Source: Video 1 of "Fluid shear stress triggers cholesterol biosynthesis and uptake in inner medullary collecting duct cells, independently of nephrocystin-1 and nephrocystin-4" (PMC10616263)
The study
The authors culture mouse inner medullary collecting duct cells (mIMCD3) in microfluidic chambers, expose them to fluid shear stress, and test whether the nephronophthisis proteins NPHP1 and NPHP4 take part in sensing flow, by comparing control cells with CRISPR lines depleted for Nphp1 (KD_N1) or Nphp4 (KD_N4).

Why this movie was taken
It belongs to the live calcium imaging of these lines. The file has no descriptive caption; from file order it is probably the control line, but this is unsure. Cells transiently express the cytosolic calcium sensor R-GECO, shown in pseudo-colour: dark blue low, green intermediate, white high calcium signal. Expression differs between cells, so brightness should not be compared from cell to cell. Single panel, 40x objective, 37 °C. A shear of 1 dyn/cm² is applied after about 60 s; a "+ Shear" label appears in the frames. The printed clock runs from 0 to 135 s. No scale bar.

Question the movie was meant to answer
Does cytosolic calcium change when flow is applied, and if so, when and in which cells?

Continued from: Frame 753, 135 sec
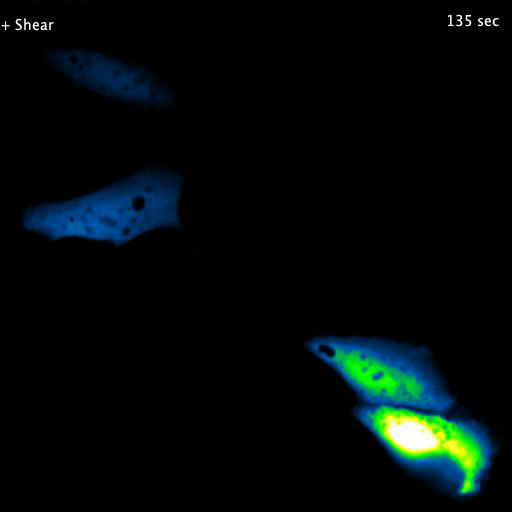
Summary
Collecting duct cells keep resting cytosolic calcium low by pumping it out or into the ER. In other renal epithelia, flow raises it through mechanosensitive entry, ATP signalling and ER release.

Here four R-GECO-expressing cells dim smoothly until 65 s without a spike, mostly by bleaching. The shear label appears at about 61 s. At 65–67 s all four step up together, but sensor-free vacuoles fill with light just as much, so this is probably an optical effect of flow. The signal then drifts down until 85 s. From 85 s light is added again, and from about 88 s a true calcium rise probably begins. It peaks at about 98 s in the larger isolated cell and 101–104 s in the dimmer cell of the apposed pair. Signal is then about twice its 83 s level and above its starting level. Most of the gain is lost by about 116 s in the larger cell and several seconds later in the dimmer partner. By 135 s all are near rest. I saw no wave, and the cells stayed attached.

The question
Largely answered: cytosolic calcium probably rises once, slowly and reversibly, starting about 27 s after shear and peaking after about 40 s. The evidence is strongest in the larger isolated cell and the dimmer partner (about 2-fold after removing the added light), good in the unsaturated margin of the brightest cell (about 1.5-fold), and weak in the dimmest cell (about 1.3-fold), whose rise is mostly haze. Bright cytoplasm gains more than thin cytoplasm or vacuoles, which added light cannot do. The cells peak and recover at different times, which a lamp change cannot do. The fall, up to 6% per second, is several times the pre-flow bleaching. Still, haze and focus change during the same seconds and blur the exact size and onset. These folds are sensor signal, not calcium concentration. A no-flow control is missing, and the line is uncertain, so nothing follows about NPHP1 or NPHP4.

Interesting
1. The step at flow onset is a trap. The study's two other recordings also jump at flow onset, in one with a large rise in cell-free background, so raw brightness after flow overstates calcium. The thin margins and process seen from 87 to 109 s probably appear because this added light lifts them above the display cutoff. Moderate confidence. Test: a calcium-insensitive co-marker, or subtraction of local background.

2. The dimmer partner rises about 2 s later than the larger isolated cell, peaks about 3–4 s later and recovers about 5 s later. Cells may differ in threshold or clearance; its touching neighbour rises earlier, so contact does not hold the pair strictly in step. Low confidence with four cells. Test: many cells, with a gap-junction blocker.

3. The delay of nearly half a minute fits a slow intermediate better than direct channel opening. In collecting duct tubules, flow-induced calcium depends on connexin 30 hemichannels that release ATP (PMC3797415), and in the distal nephron losing P2Y2 receptors roughly halves it (PMC3151261). Low confidence here, since flow may also have reached the cells late. Test: apyrase, store depletion, and tracer beads to time the arrival of flow.

